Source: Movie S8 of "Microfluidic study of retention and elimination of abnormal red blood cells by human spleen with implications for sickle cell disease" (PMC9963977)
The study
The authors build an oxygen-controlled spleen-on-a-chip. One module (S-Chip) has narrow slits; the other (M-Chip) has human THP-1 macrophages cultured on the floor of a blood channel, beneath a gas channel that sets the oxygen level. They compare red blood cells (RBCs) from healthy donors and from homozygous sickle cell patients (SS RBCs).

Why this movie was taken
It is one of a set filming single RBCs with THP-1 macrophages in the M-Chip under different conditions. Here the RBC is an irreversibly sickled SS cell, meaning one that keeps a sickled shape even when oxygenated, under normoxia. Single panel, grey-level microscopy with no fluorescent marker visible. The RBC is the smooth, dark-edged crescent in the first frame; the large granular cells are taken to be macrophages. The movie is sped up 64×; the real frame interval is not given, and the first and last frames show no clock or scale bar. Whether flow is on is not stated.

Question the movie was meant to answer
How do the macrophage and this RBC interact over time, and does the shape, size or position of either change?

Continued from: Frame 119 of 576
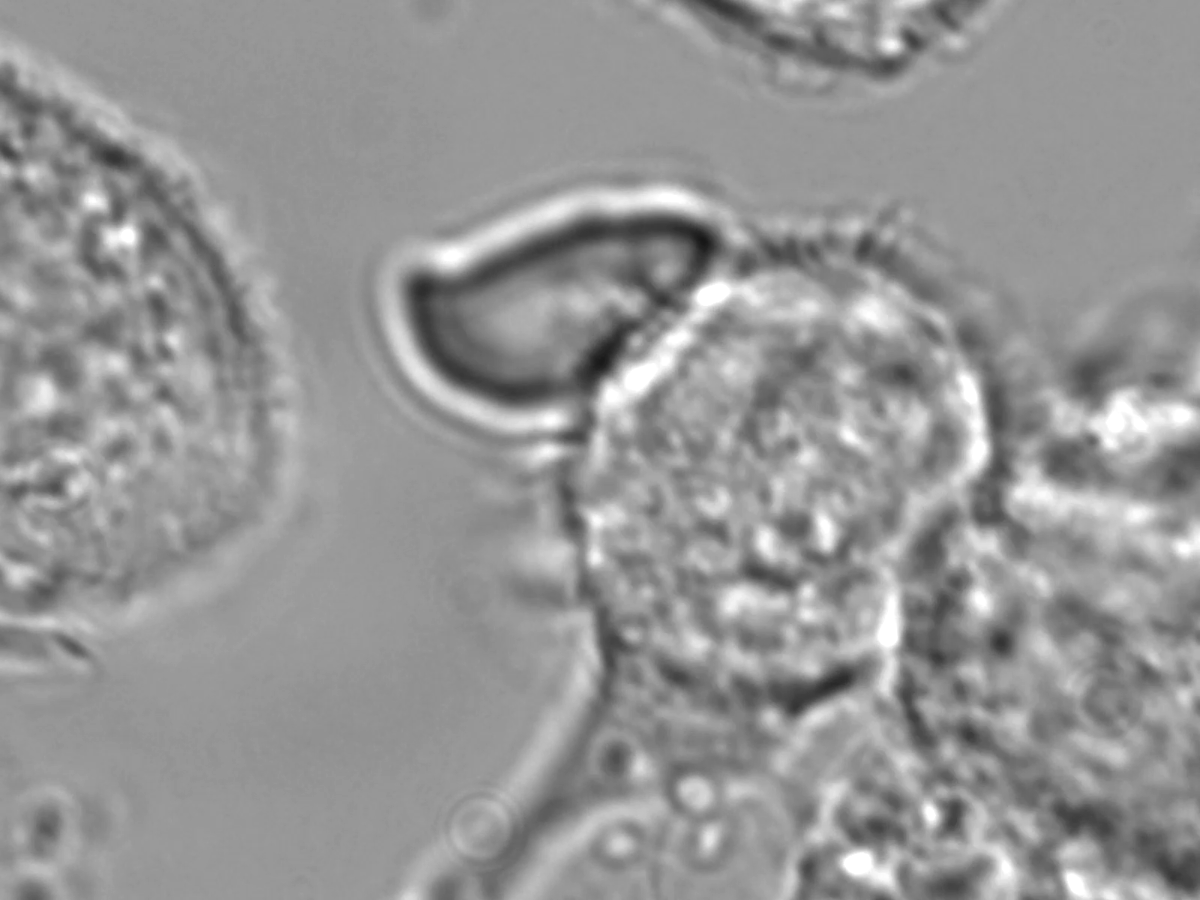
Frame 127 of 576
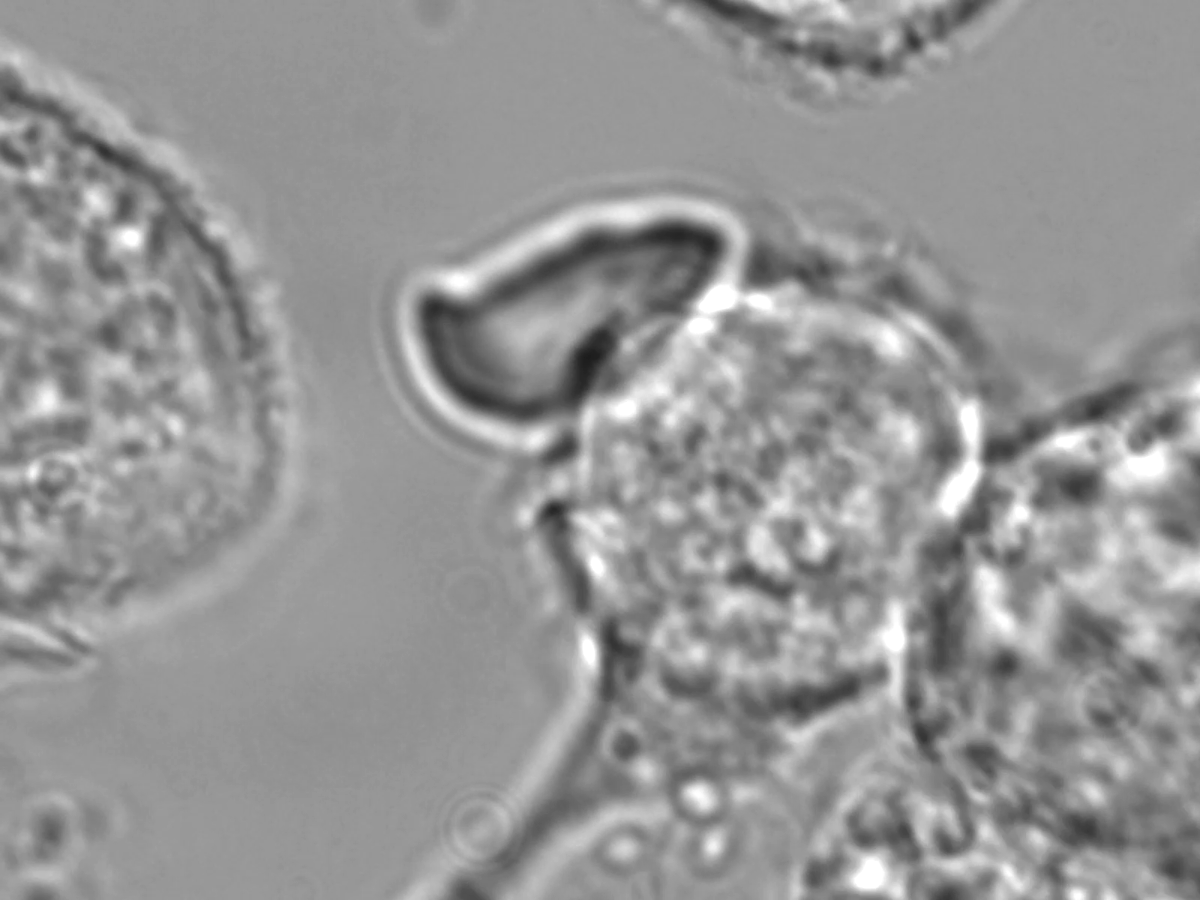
A pale, arched film appears across the sickled cell's contact face: possibly a thin lip that the macrophage raises over it, possibly only overlap or a dent. The film builds up steadily between the granular dome and the red cell's dark edge, near the lower corner, while the red cell shifts slightly toward the macrophage with little further turning. The earlier band there faded, but this film persists to the end of the interval. Local actin protrusion could produce it, and nothing here shows that it is closing around the target. The upper attached corner looks more pointed, but length hardly changes and most of the cell remains free.

Beneath the red cell, the macrophage also raises a small flap from its flank, not clearly attached to the target. Over the dome, discrete spikes merge into folded ruffles, so remodelling is widespread. The neighbouring macrophage extends a sharper upper edge to the dome's far side, perhaps spreading or coming into focus, while the indentation there becomes shallower.

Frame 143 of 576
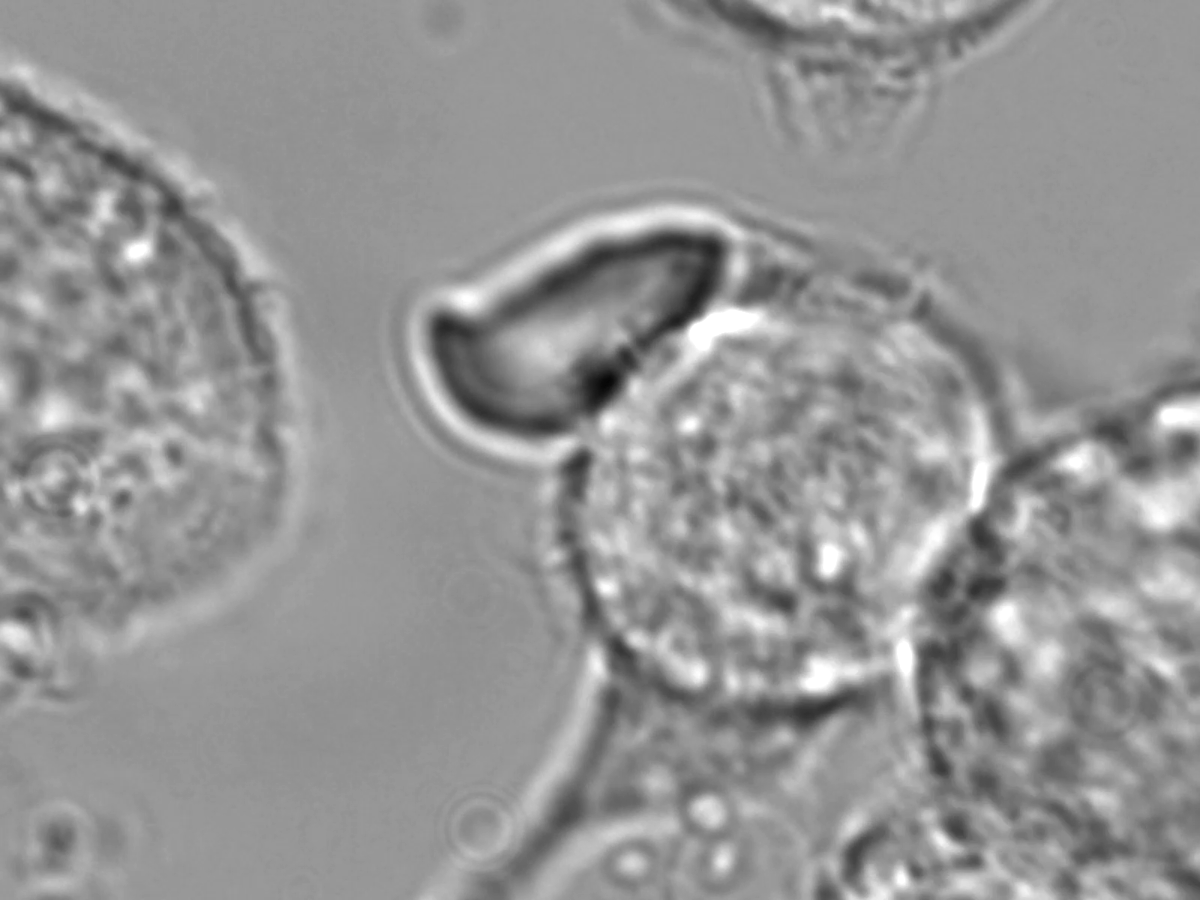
The macrophage rounds up again and the pale film over the contact disappears without more of the sickled cell being taken in. The film clears early in the interval, leaving a straighter, tighter border, so if it was a membrane lip it was short-lived. The flap below the red cell shrinks to short spikes and then a nearly smooth flank, while the dome becomes fuller and more circular. Cortical actomyosin tension could drive this, with adhesion holding the target.

Over the dome, the folded ruffles settle into a thin veil that reaches the red cell's upper attached tip. It could be a new membrane anchor, but it does not cover the cell. Fine striations late at the lower contact may be small tethers or wrinkles.

The red cell hardly moves beyond the shared drift and keeps its curved outline, so it is retained rather than engulfed. The macrophage above also extends a fringed veil into open space, showing that protrusion does not require this target.

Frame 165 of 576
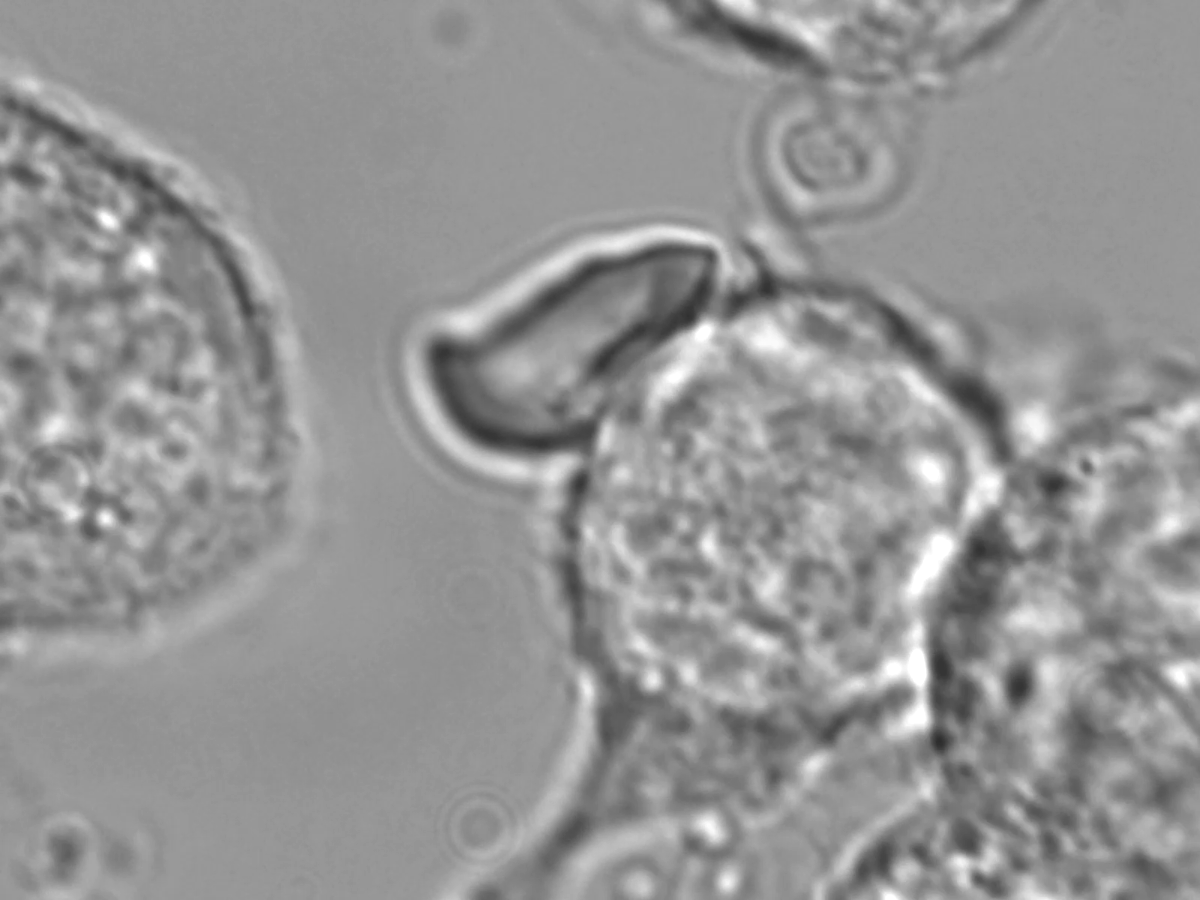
The macrophage keeps the sickled cell on a shallow hold while relaxing from its rounded state and rearranging membrane at the contact. The lower edge of the dome loses its sharp boundary and the flank straightens into the spread base, consistent with falling cortical tension. The veil at the red cell's upper tip thins and pulls back to a few short spikes, so the possible anchor there did not grow into a cup.

Along the contact face, a pale oblique band forms midway and the dark lower corner fades, leaving a dark line inside the red cell's border. This may be another membrane lip overlapping the face, or the red cell tilting. Its free tip dips slightly beyond the shared drift and its upper tip looks sharper, but its length holds and its outer side stays bare.

The macrophage above gathers its fringed veil into a thin hooked process, which then curls into a rounded loop. This is probably a folding ruffle, or perhaps a bleb. A strand from it nearly reaches the central macrophage's spikes, though contact is unresolved.

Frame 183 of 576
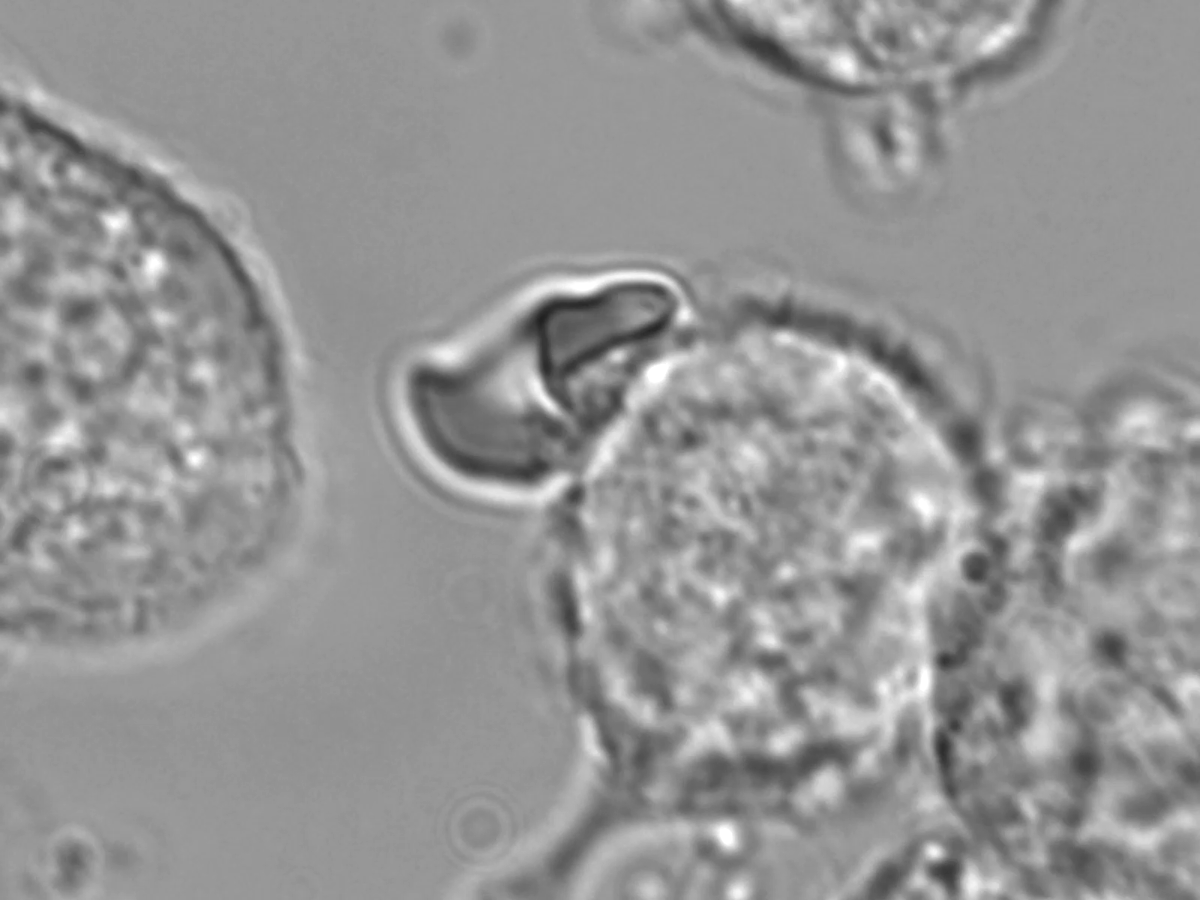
The macrophage now changes the sickled cell far more strongly, gripping or deforming the half it holds. The line seen earlier inside the red cell's border spreads across the attached half, then sharpens quickly midway through the interval into a dark-rimmed wedge that persists. A pale, textured patch opens between this wedge and the dome. The macrophage may have pushed an actin-rich lip into or over the red cell, making the sharp edge a cup rim. Equally, adhesion and pressure may have buckled the red cell so that part folds into another plane. The earlier line was therefore probably the start of this change, not simple tilting.

The red cell looks slightly shorter, but folding could cause that without volume loss, and its free half remains uncovered. The dome rounds again above a sharper base, suggesting renewed cortical tension, while a small loop beside the upper tip gives way to fine spikes. The macrophage above retracts its looped process to a stub, ending any possible bridge.

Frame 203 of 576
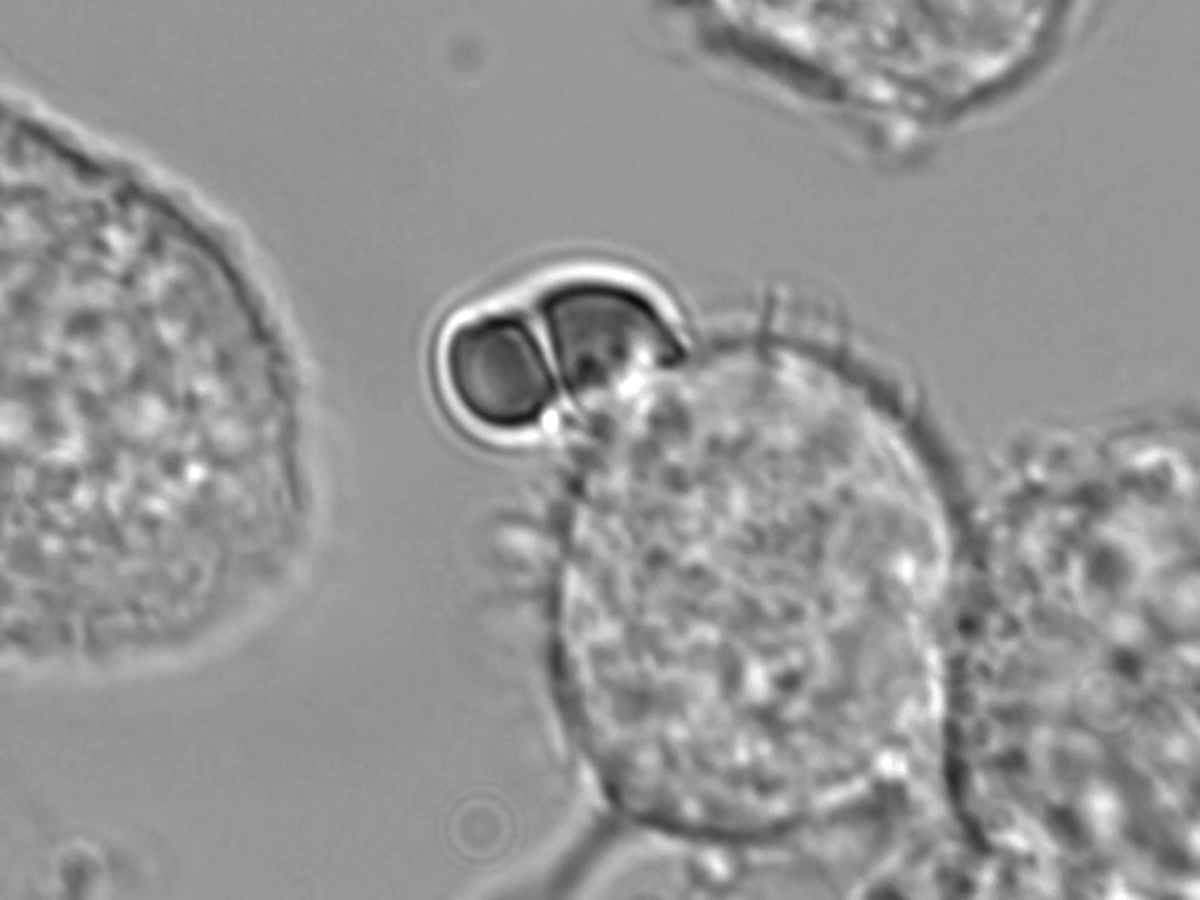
The macrophage is bending or cinching the sickled cell into two compact lobes, the largest shape change so far. The pale gap beside the wedge narrows steadily to a thin cleft. The free half then quickly loses its pointed end, becomes barrel-shaped and swings up toward the attached half, which broadens over the dome. Neighbouring cells do not move this way, so drift cannot explain it. The outline also notches at the cleft, favouring real buckling over a cup rim merely overlapping a straight cell.

An actin-rich membrane band may be squeezing the cell's middle, as macrophages can do to red cells in other work, or adhesion at both ends may be folding it. The cell is clearly shorter, but folding hides its volume, and its outer side remains uncovered. Irreversible sickling therefore does not prevent strong deformation here.

The macrophage sharpens its rounded base, probably under cortical tension, while separate spikes lengthen over its top and flank.

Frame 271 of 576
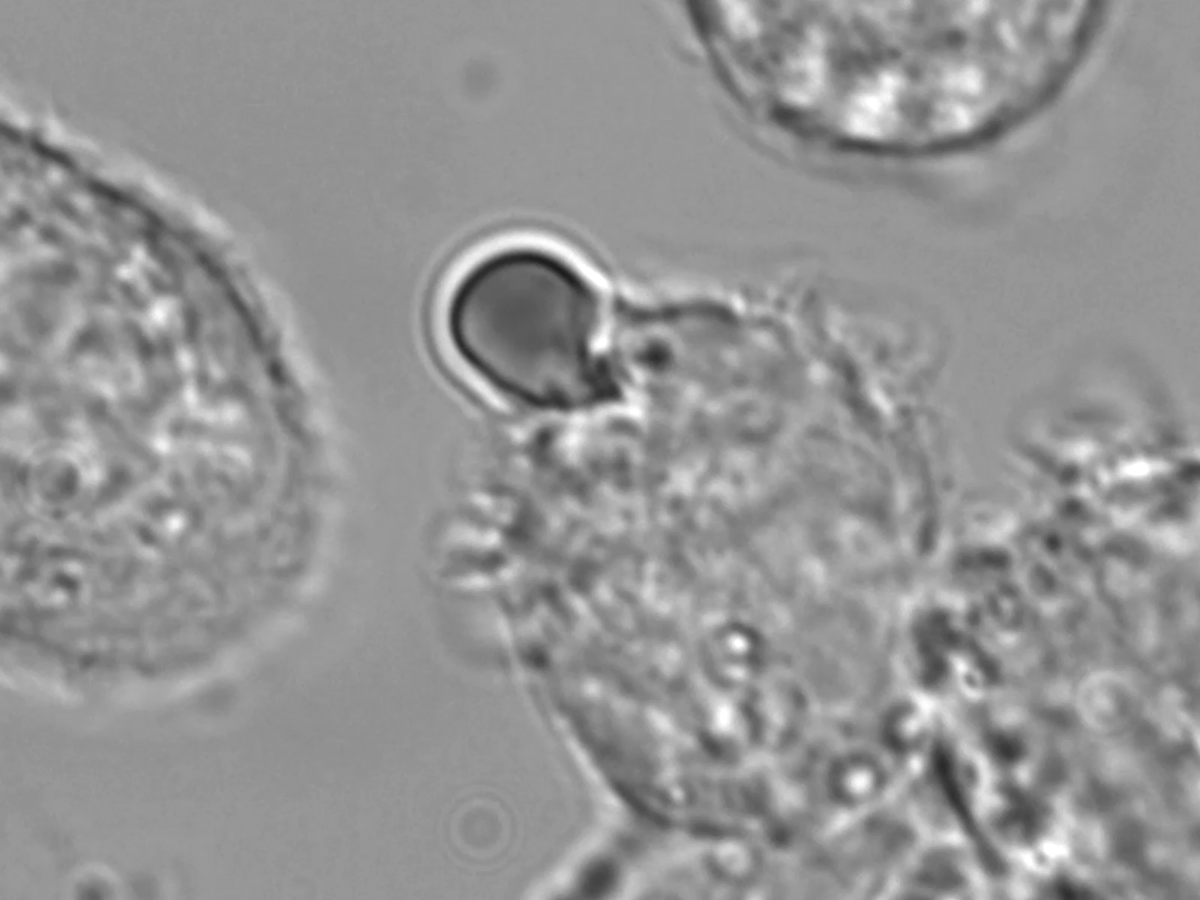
The macrophage loses the two-lobed pinch, and the sickled cell becomes one compact, nearly round body still attached by a narrow, ragged neck. The cleft holds its place at first, then shifts toward the macrophage between about frames 213 and 222 as the free lobe broadens, and breaks into fine lines near the contact before the body rounds up. The fold or squeezing band was therefore not a permanent division.

The macrophage may have squeezed contents into the free lobe, or the red cell may have unfolded and tilted end-on. Rounding could also follow membrane loss, as in spherocytes; the body now covers about half the area of the original crescent, but its depth is not known. A dark speck settles inside the macrophage outline beside the neck late in the interval, perhaps a nibbled fragment or part of the red cell's attached end. The red cell's outer side stays bare, so any engulfment is far from complete.

Meanwhile, the macrophage's smooth dome becomes ragged and tapers toward the red cell, with spikes on its flank and ring-like vesicles, possibly vacuoles, near its base. Cortical tension has probably relaxed as actin protrusion resumed, although focus may contribute. The macrophage above retracts its stub and rounds up.

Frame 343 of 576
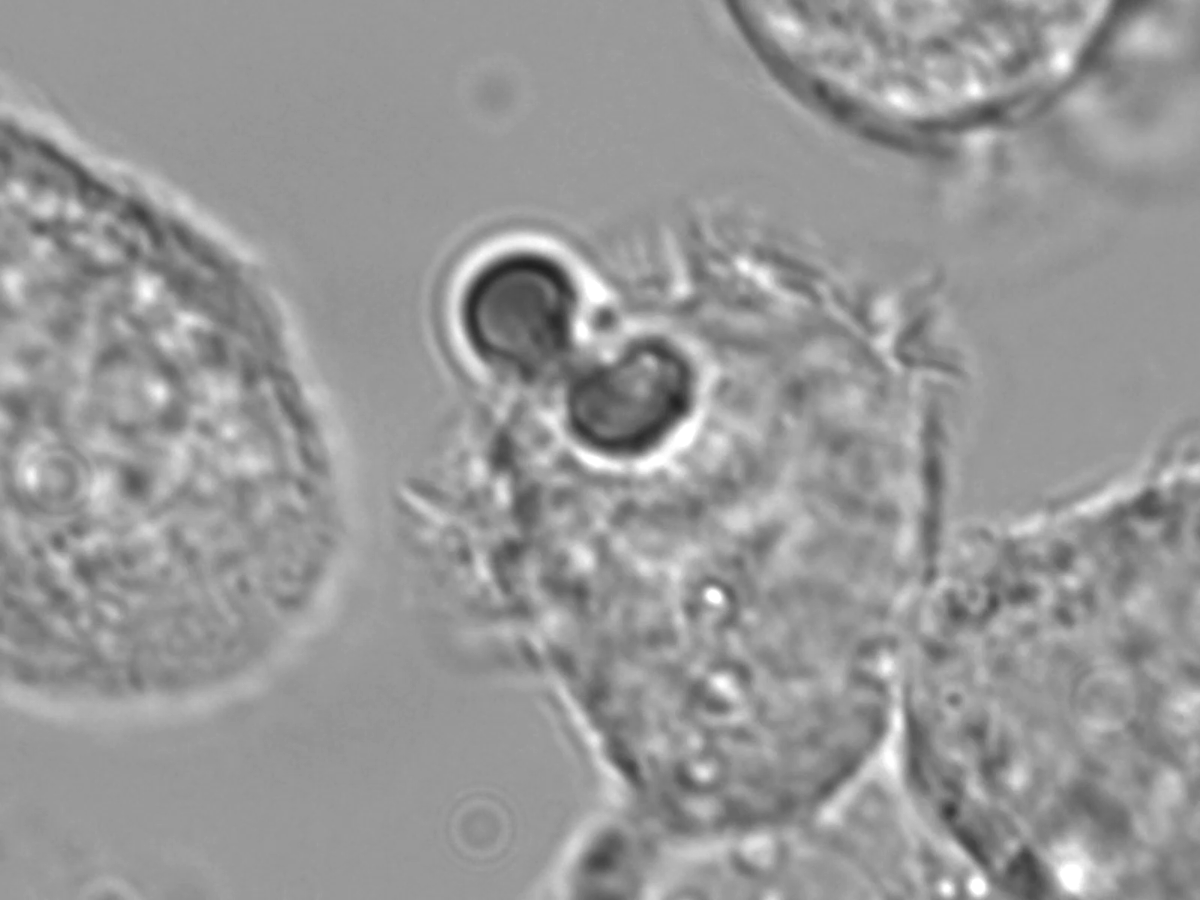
The macrophage now appears to be engulfing the sickled cell by drawing it through a narrow neck. A dark extension of the neck lengthens into the macrophage outline and, by about frame 288, joins the earlier dark speck to form a hook, which then steadily thickens into a plump lobe while the outer sphere shrinks. The outer part loses about a third of its area as the inner part roughly triples, and their sum stays nearly constant. These reciprocal changes fit transfer of one cell's contents and membrane better than rotation alone, although the lobe could still lie over the macrophage instead of inside a cup. The speck was therefore probably the folded tip of this extension, not a nibbled fragment.

An actin-rich cup probably grips and pulls the inner part while a tight rim constricts the neck. Passage through it implies that the contents can flow, as expected if haemoglobin S is largely depolymerized under normoxia. The neck persists and the outer lobe stays bare, so uptake is incomplete; pinching in two remains possible.

Spikes multiply over the macrophage's top, showing active protrusion beyond the contact as well.

